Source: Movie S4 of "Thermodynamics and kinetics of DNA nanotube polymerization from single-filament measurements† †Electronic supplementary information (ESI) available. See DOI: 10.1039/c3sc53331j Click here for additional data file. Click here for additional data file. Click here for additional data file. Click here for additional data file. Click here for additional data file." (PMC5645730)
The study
The authors use total internal reflection fluorescence (TIRF) microscopy to follow single DNA nanotubes, assembled from identical small DNA tiles, in a cell-free solution, and measure how tube length depends on free tile concentration and temperature.

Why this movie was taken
It is one example condition, 38.3 °C with 400 nM initial free tiles and 7 nM tiles in pre-formed nanotube nuclei. Signal is Cy3 on the tiles; the nuclei were made with bright (all Cy3) and dim (33% Cy3, 67% Cy5) bands as position markers. Free tiles are also Cy3-labelled. Methylcellulose, a crowding agent, holds tubes near the glass, where they can still move. Left: whole field, with clock (minutes; overprinted late in the movie) and 10 µm bar; the white box marks the region at lower right, where a red line appears to be the tube trace. Upper right: kymograph of one tube (160 frames, 40 min; dashed lines are offset linear fits to its ends). About 4 frames per min, about 42 min.

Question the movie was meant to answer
Does the length of the nanotubes change over time in this condition, and if so, how, and is it steady at each end?

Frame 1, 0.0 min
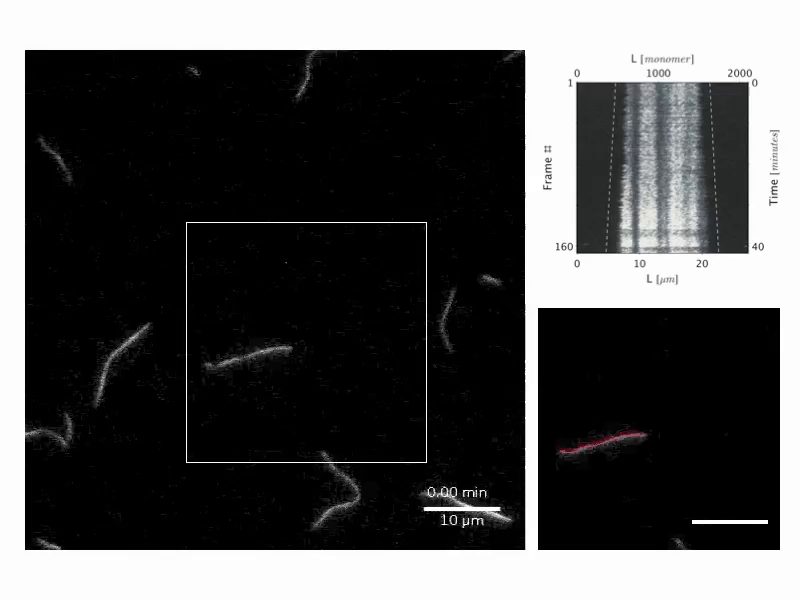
The system is a cell-free polymer: identical small DNA tiles bind their neighbours by base-pairing of short sticky ends and close into a hollow tube. In DNA-tile tubes generally, tiles join and leave mainly at the two ends. Joining speeds up with free tile concentration, whereas leaving speeds up with temperature as the sticky-end bonds weaken. No fuel such as GTP is spent, so the balance should set a critical tile concentration, above which tubes grow and below which they shrink. The experiment tests which side 38.3 °C and 400 nM free tiles fall on, using the nuclei's bright and dim Cy3 bands as internal markers to measure each end separately.

At time zero, the nuclei are already separate filaments, several roughly 10 µm long and a few much shorter; the boxed tube spans about 11–12 µm. Several tubes curve or bend, which fits semiflexible polymers confined near the glass by methylcellulose yet still mobile. Free tiles add little background, as expected because TIRF lights only a thin layer and they diffuse quickly. A single frame cannot show growth, but the authors' kymograph of the whole recording, with its end fits slowly diverging, predicts slow lengthening at both ends.

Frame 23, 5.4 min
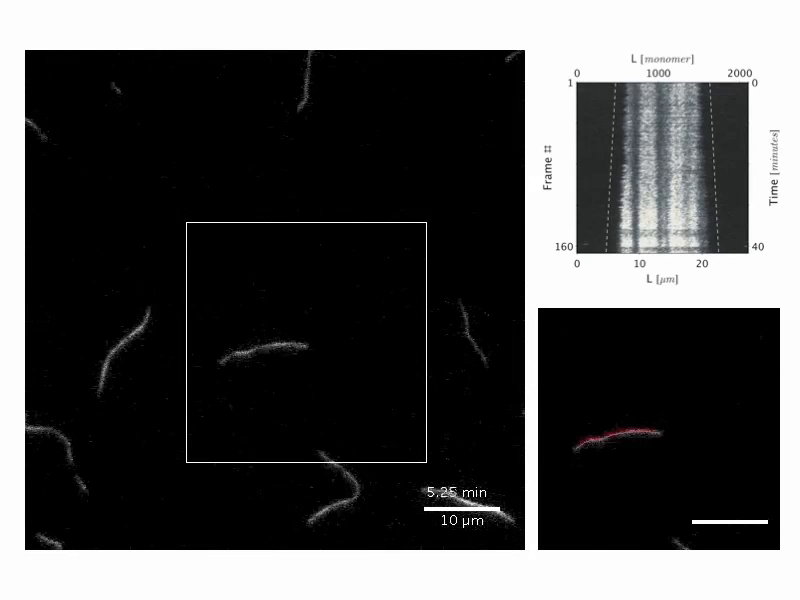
The tubes mostly diffuse, slide and flex over these five minutes, and any net tile addition is too small to see directly. The boxed tube drifts back and forth by a couple of micrometres and its curvature fluctuates, yet its contour stays near 12 µm. That does not mean tiles have stopped exchanging: averaged over the whole recording, the kymograph fits imply about 0.035 µm/min per end, or roughly 0.4 µm in total by now, close to what the blurred, moving tips can hide. The net rate therefore looks like a slight excess of joining over leaving at most.

The strongly bent tube below the box slides about 2 µm around its bend within the first minute, its upper arm lengthening as the lower one shortens, and later partly back. The bend stays nearly in place meanwhile, so it probably belongs to the path the surroundings allow rather than to a lattice defect or a firm anchor.

Shorter tubes wander farther, as expected from their lower drag. Near the left-hand edge, one starts in contact with the tip of an arched tube, passes along it and has left its side by about 2 min; a short tube is again near that tip at 5 min, across a gap. DNA-tile tubes can join end to end, but touching was not enough here.

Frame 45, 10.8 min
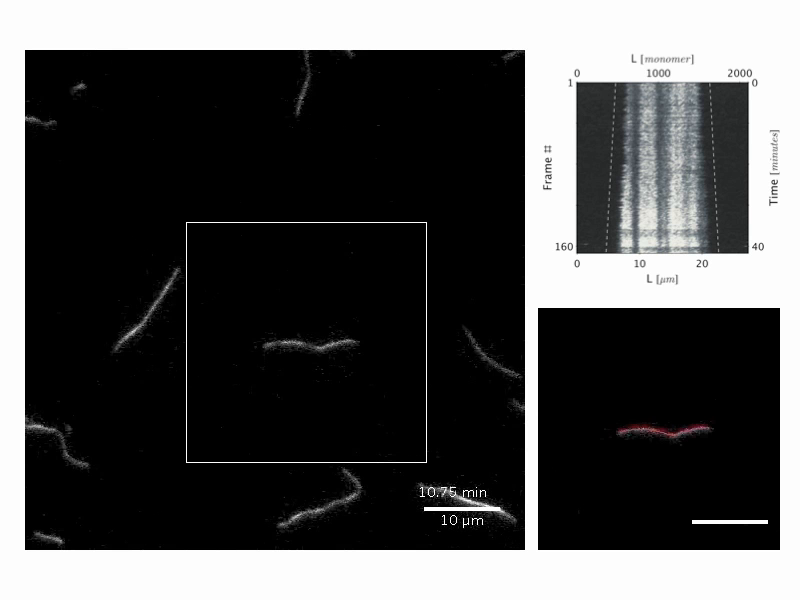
The tubes now move mainly lengthwise, probably snaking through the entangled methylcellulose along paths that resist sideways motion, while any net tile addition remains slow. The bent tube slides a few micrometres around its bend, mostly within the first one to two minutes: its upper arm shortens as its lower arm lengthens, and the bend stays in place while the tube passes through it. Growth at one end and loss at the other could look similar, but would need rates many times the kymograph's 0.035 µm/min. The boxed tube likewise advances past a nearly stationary dip between 9.1 and 9.8 min, just after its left tip swings briefly downward.

The boxed tube's contour is still about 12 µm. The 0.4 µm gain that the average rate predicts for this interval is not apparent, though the fuzzy tips could hide most of it. Its straight neighbour to the left reads nearly 14 µm, against about 12 µm at the start, so tubes may differ in how fast they gain tiles, or a dim tip of this one may have come closer to the glass. The short tube near the arched one drifted away, so that encounter did not produce end-to-end joining.

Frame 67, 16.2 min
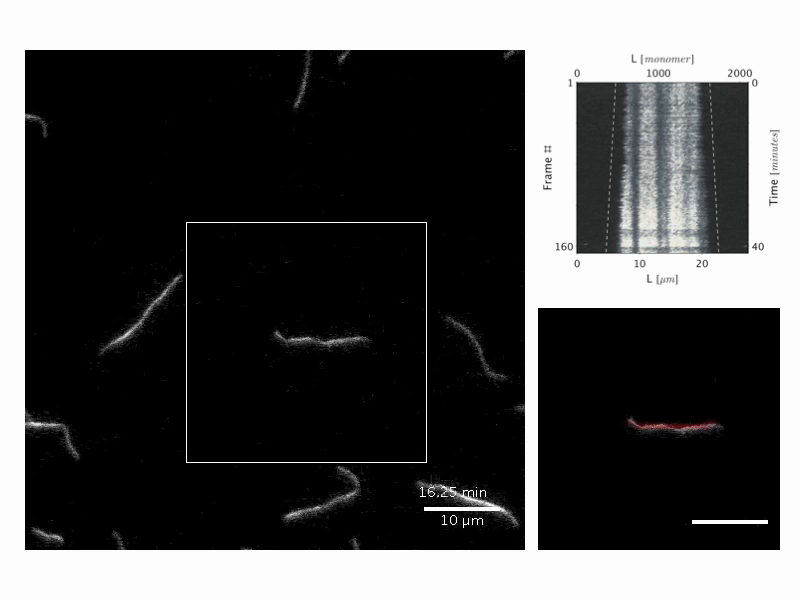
The tubes keep sliding along curved paths set by their surroundings, and the boxed tube now shows a tip choosing a new path. It slides about 2 µm toward its right-hand end by 11.8 min and back by 12.5 min, when its left tip re-enters pointing upward rather than along its former line. As the tip partly withdraws, the kink stays nearly in place, as does the central dip for most of the interval. This supports snaking through methylcellulose: the middle keeps its path, while a tip that has withdrawn can explore a new gap.

Net tile addition remains unresolved in this tube, whose contour is about 12–12.5 µm, hardly more than at the start. The straight neighbour to its left reads 0.5–1 µm longer than at 10.8 min, somewhat more than the 0.4 µm expected from the boxed tube's average fits. It may be growing, but a dim tip moving closer to the glass could contribute.

The arched tube's arm toward the field edge is now about twice as bright as its free arm, so a second tube may lie alongside it there. Methylcellulose bundles DNA-tile filaments side to side in other work (PMC9134502). A short tube beside the arched one's tip at 11.8 min is gone by 12.5 min without lengthening it, so end-to-end joining is again unsupported.

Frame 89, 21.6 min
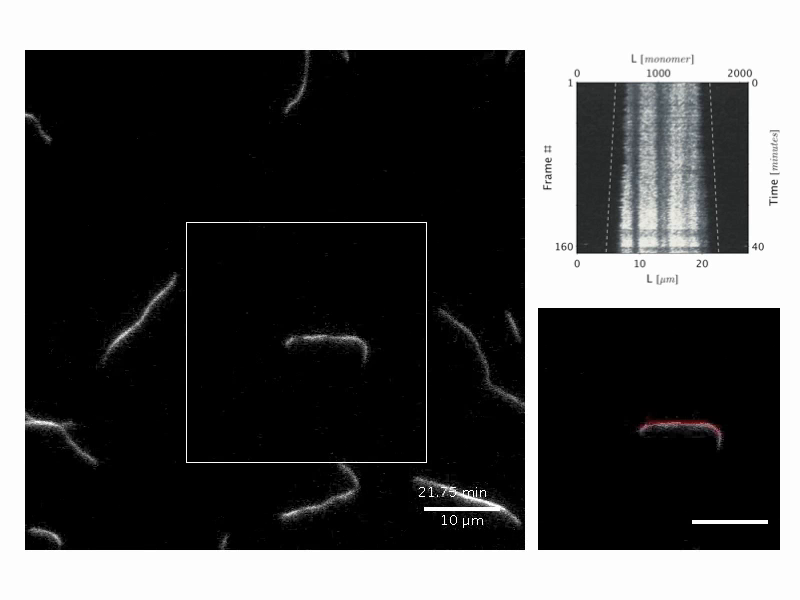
Two nanotubes probably joined end to end, the first good candidate for such an event. At 17.2 min the tube right of the box is still separated by a small gap from another, which has slid in from the field edge. About half a minute later they form one continuous contour, which holds its kinked shape through 21.6 min. The two tips closed most of the gap by sliding, so the event is contact that lasts, not tile addition. The exposed sticky ends of the two rims probably paired; an overlap of unbonded tips is less likely, because the kink shows no brighter doubled stretch and the contour persists.

Sides meet as well. At the arched tube near the left edge, a second filament end splits off like a branch from about 18 min, where the arm behind it is about twice as bright as the free arm. A second tube therefore probably lies side by side with the arched one, with its tip peeling away. Methylcellulose favours such bundling without any sticky ends. A tube about 6 µm long, by contrast, meets and crosses the bent tube's side around 19.5–20.1 min and leaves again, so not every side contact lasts.

The boxed tube's tips keep probing: the left one stands up, then turns down, and the right one bends sharply by 21.6 min. Its contour is about 12.5 µm and its straight neighbour's about 15 µm, so slow net growth of the boxed tube remains unresolved by eye.

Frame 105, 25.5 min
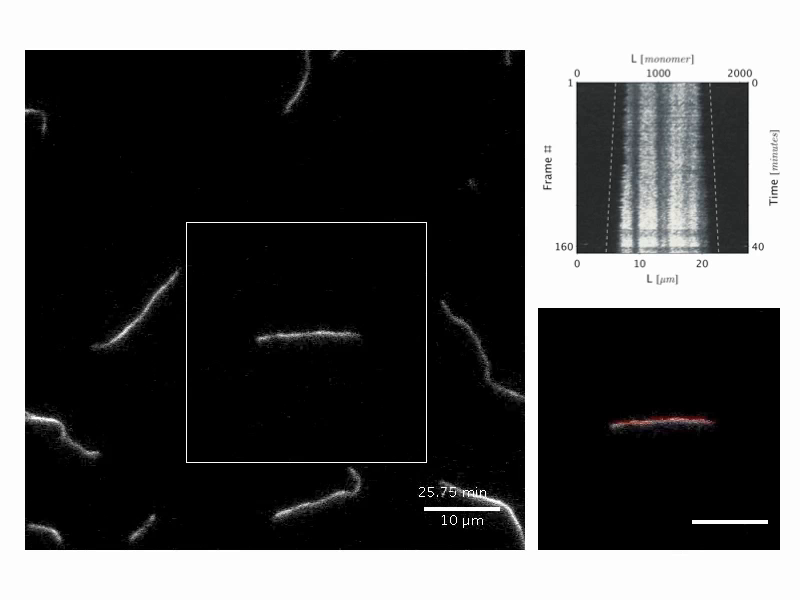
Slow net tile addition is now becoming visible in the boxed nanotube. As it slides 2–3 µm toward its left end, its bent right tip withdraws and straightens by 22.8 min, leaving a nearly straight tube whose length is easier to judge. It spans roughly 13–13.5 µm, against 11–12 µm at the start and about 12–12.5 µm at 16 min, so most of the gain so far is recent. Joining therefore probably outpaces leaving at the ends, though fuzzy tips and lateral drift prevent separating the two ends by eye. The rapid straightening also suggests that the bend was elastic, imposed by the tip's path rather than built into the lattice.

The two tubes right of the box still form one continuous contour after nearly eight minutes, strengthening the case for end-to-end joining. Near the left edge, the branch-like tip on the arched tube shortens and folds away between 22.8 and 23.6 min, while the stretch just past the arch becomes brighter than before. The second tube has therefore probably zipped back along the arched one, or slid back beside it, rather than leaving: the pair stays associated side by side while its members move relative to each other.

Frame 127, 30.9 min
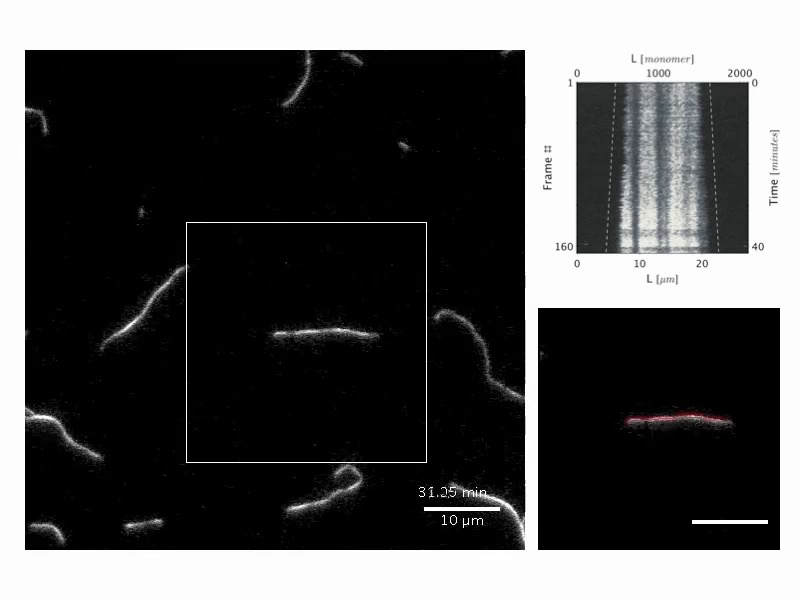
The boxed nanotube keeps gaining tiles slowly while it diffuses along its path. It slides back and forth, including about 4 µm rightward between 28.2 and 30.0 min, but its contour stays at about 13.5–14 µm, near the 13.7 µm the kymograph rate predicts. In that kymograph the inner bands keep nearly constant spacing while the outer edges diverge, so tiles probably add at the ends rather than within the wall.

The bent tube slides about 1 µm toward its bend by 26.5 min, then its leading tip curls into a hook of roughly 1.5 µm radius. Thermal bending this tight is costly for a tube with a persistence length of many micrometres, so the methylcellulose probably guides the tip, although local lattice curvature is possible. Some apparent tip lengthening could come from a dim end nearing the glass.

The probable joined tube remains continuous after 13 minutes, despite its free tip bending over, further favouring a bonded junction.

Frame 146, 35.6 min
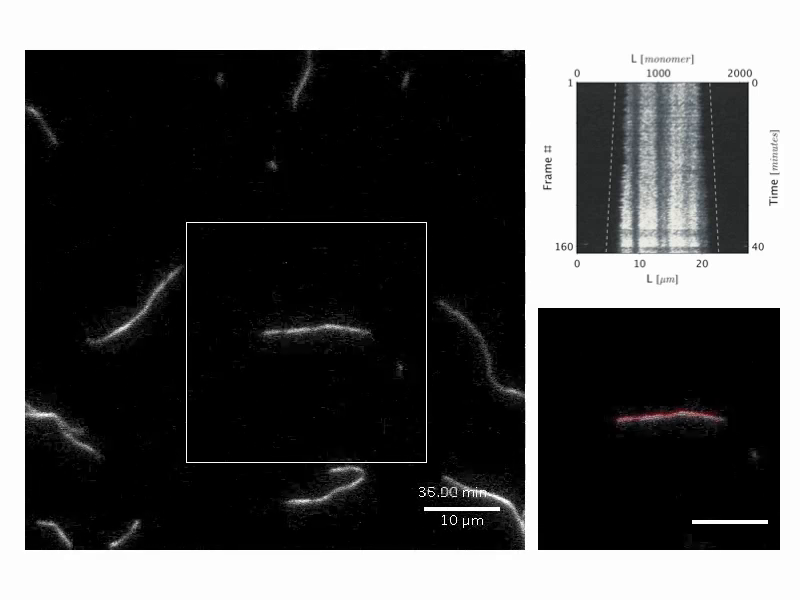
The boxed nanotube is still lengthening slowly, at a pace the free tiles can sustain. Its contour reads about 14–14.5 µm, close to the roughly 14 µm the kymograph rate predicts. Going from 11–12 µm to this is a gain of about a fifth to a quarter. If other tubes gain similarly, nuclei holding 7 nM of tiles would take up only a few nM from the 400 nM pool, so joining should barely slow, and the kymograph's edges indeed keep spreading. The weaker signal at 35.6 min affects all tubes at once, probably from focus, so it is not tile loss.

The bent tube's hook opens by 33.4 min: its tip straightens into an arm while the turn stays in place. Such reshaping weakens my suggestion of local lattice curvature and favours guidance by methylcellulose. The probable joined tube also straightens its free tip, yet stays continuous almost 18 minutes after contact. On the arched tube, a short side tip peels off around 33–34 min, folds back and shows again at 35.6 min, as expected if a second tube still lies alongside it. Tiny mobile specks, probably very short tubes, appear near the boxed tube without visibly joining it.

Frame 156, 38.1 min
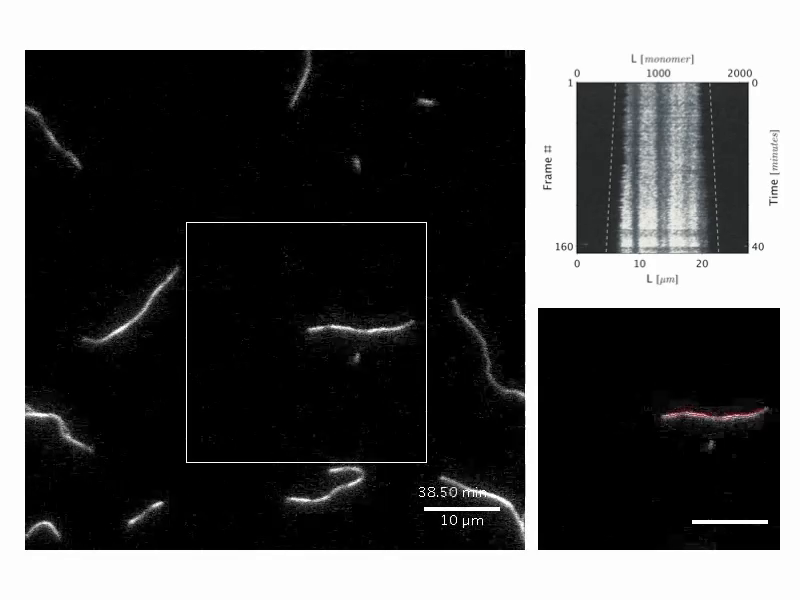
The tubes are still diffusing much faster than they grow. The boxed nanotube barely moves until the last half minute, then slides about 6 µm to its right within some 15 seconds, far more than tile exchange at both ends could add. Its leading end follows the former right-end line before turning into new space, and the hump it rides over stays in place while the tube passes, again favouring snaking along a methylcellulose path.

The arched tube now opens into two strands with a gap between them between about 36 and 38 min, meeting again on both sides of the gap. This is the clearest sign that it is two tubes lying side by side: thermal bending can part them locally, and the crowding by methylcellulose probably keeps pressing them together.

The boxed contour remains about 14–14.5 µm, since the expected gain of less than 0.2 µm is too small to see. Its straight neighbour now spans 16–17 µm, against about 15 µm at 21.6 min, so slow net tile addition probably is not peculiar to one tube. The several micrometres gained by the tube at the upper left edge are too fast for addition; it is sliding into view.

The probable joined tube stays continuous about 20 minutes after contact. The signal has recovered, supporting focus as the cause of the earlier dimming.

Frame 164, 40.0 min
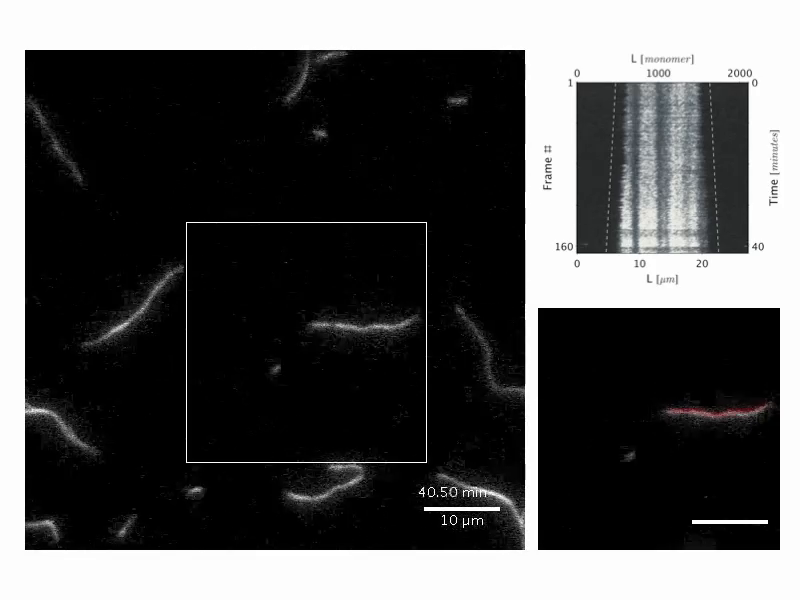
A short nanotube has probably broken in two, although slow end growth remains the main change in this population. Until 39.8 min the tube below and left of the box spans roughly 6 µm, with a bright band at each end and a dimmer middle. At 40.0 min a piece of about 4 µm lies near its former place, bright at only one end, and a separate bright piece of about 2 µm lies some 5 µm beyond where the other bright end was. Both their lengths and their total Cy3 signal, allowing for the dimming, add up to the former tube, and such short tubes can diffuse that far in 15 seconds. Tile loss at the slow measured end rates is far too slow. Scission has been reported for DNA-tile nanotubes in other work. One frame cannot quite exclude part of the tube leaving the thin TIRF layer while another short tube enters.

The late dimming affects and blurs all tubes, so focus is the likely cause. The boxed tube now moves less than about 1 µm and stays at 14–14.5 µm; any gain is hidden by blur. A tiny tube passes several micrometres from its left end without joining. The probable joined tube remains continuous after 22 minutes. The upper-left tube slides further inward, confirming movement rather than rapid growth.

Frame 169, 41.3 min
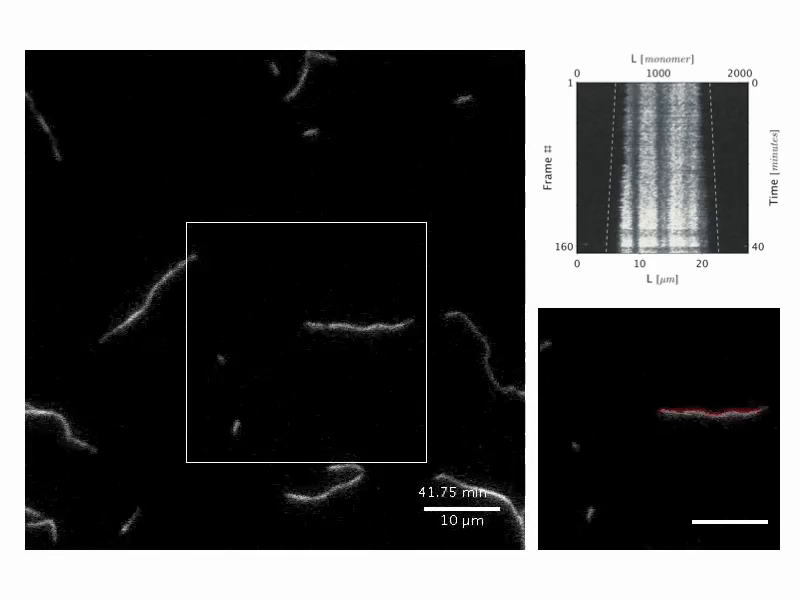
The nanotubes continue to diffuse much faster than they grow. The boxed tube shifts by less than 1 µm and stays at about 14–14.5 µm, since ends gaining 0.035 µm/min would add only about 0.1 µm here. Its straight neighbour slides about 2 µm lengthwise, whereas the upper-left tube withdraws several micrometres toward the field edge, again by movement rather than tile loss.

The break suggested at 40.0 min now looks firmer. The remnant stays at about 4–4.5 µm in every frame and keeps a bright band at one end only, so its missing part was not just hidden above the TIRF layer. The piece of about 2 µm moves on its own into the box, near an even shorter tube, without joining it. The probable joined tube stays continuous after more than 23 minutes while its free tip bends.

Overall, joining modestly outpaces leaving in this condition. The kymograph's fits give about 2.8 µm in 40 minutes, shared almost equally between the ends, or an average of roughly three tile lengths per end per minute. Its signal edges are less even than the fits: they hardly move before about 18 min and spread at both ends afterwards. The tube signal also brightens over the recording, so dim new ends may have been missed early on.

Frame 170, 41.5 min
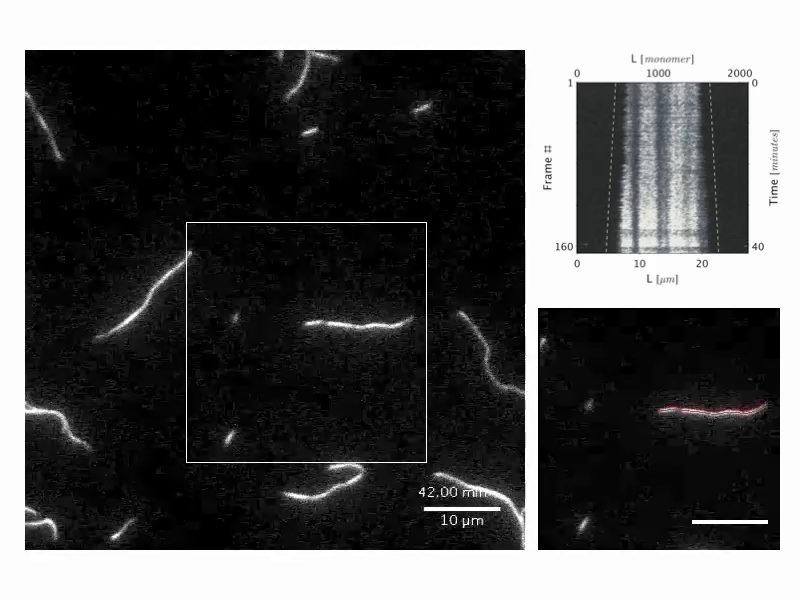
The tubes end the recording still diffusing, with no visible change in length: in 15 seconds, net tile addition at the measured rate should give the boxed tube only about 0.02 µm. Its contour stays near 14.5 µm, against 11–12 µm at the start. All tubes brighten together, but so does the empty background, so the change is mainly in how the frame is displayed and says nothing about tiles gained or lost.

In this brighter view, the boxed tube has a weak band about 2–2.5 µm from its left tip, close to a dim band in the kymograph. This is probably a nucleus marker, so the bright segment outside it probably includes Cy3 tiles added since the start.

The probable joined tube loses the hook at its free tip, roughly 2 µm, while the rest stays continuous. It probably slid along its path toward the field edge, or its tip left the TIRF layer; tile loss is far too slow. The approximately 2 µm piece in the box, probably the fragment of the broken tube, moves 1–2 µm without joining another, and the remnant stays short with one bright end.

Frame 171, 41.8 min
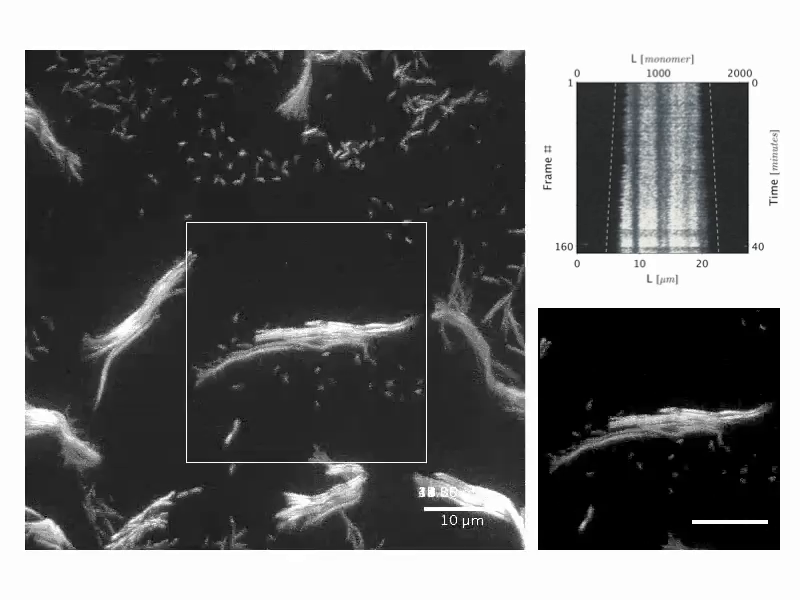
The nanotubes did not suddenly thicken, branch or multiply. The stacked clock digits and the appearance of many tube positions at once indicate a projection of the recording, so this frame shows where tubes have been rather than a new state at 41.8 min.

As a map of motion, it supports mainly lengthwise diffusion. The boxed tube, about 14.5 µm long at the end, has swept a track nearly 30 µm long but only about 3–4 µm wide, made of roughly parallel streaks. That width softens my earlier picture of fixed paths: the methylcellulose probably resists sideways motion but lets paths shift slowly, though some stage drift could add to it. Tracks fray or fork at their ends, as expected if free tips explore new gaps, while short tubes leave scattered specks over wide areas, consistent with lower drag.

The track's length is not growth, and time order is lost, so this view cannot test joining, breakage or side-by-side pairing. The evidence for slow growth at both ends remains the kymograph and the lengths in single frames.

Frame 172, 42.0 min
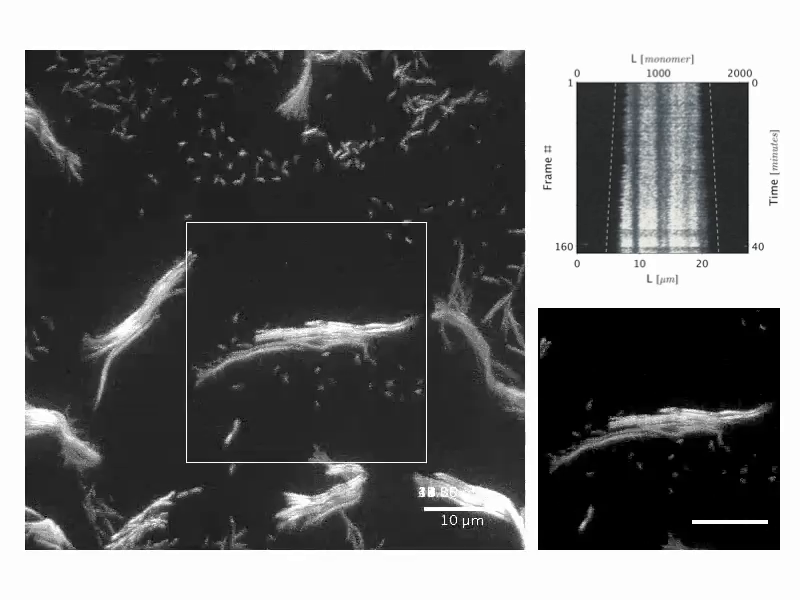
The nanotubes show no new behaviour here: every track is the same as at 41.8 min, including the frayed ends and the scattered short-tube positions. Tubes that were sliding by micrometres per frame could not all stop together, so this is the same projection held on screen. It says nothing about growth, joining or breakage in these last 15 seconds.

What the recording supports is slow net tile addition at both ends of the boxed tube, at similar average rates, but visible mainly after about 18 min. The authors' companion movie at the same temperature without free tiles shows two long tubes shrinking by about 0.15 µm/min in total, whereas this one gains about 0.06 µm/min. If the net rate rises in proportion to free tiles, the balance lies near 300 nM, so 400 nM is modestly above the critical concentration; that is a rough estimate from very few tubes. My figure of about three tile lengths per end per minute counts steps along the tube. Because several tiles make up each turn of the wall, the net number of tiles added is several times higher, and the gross exchange of joining and leaving could be faster still, which this movie cannot resolve.

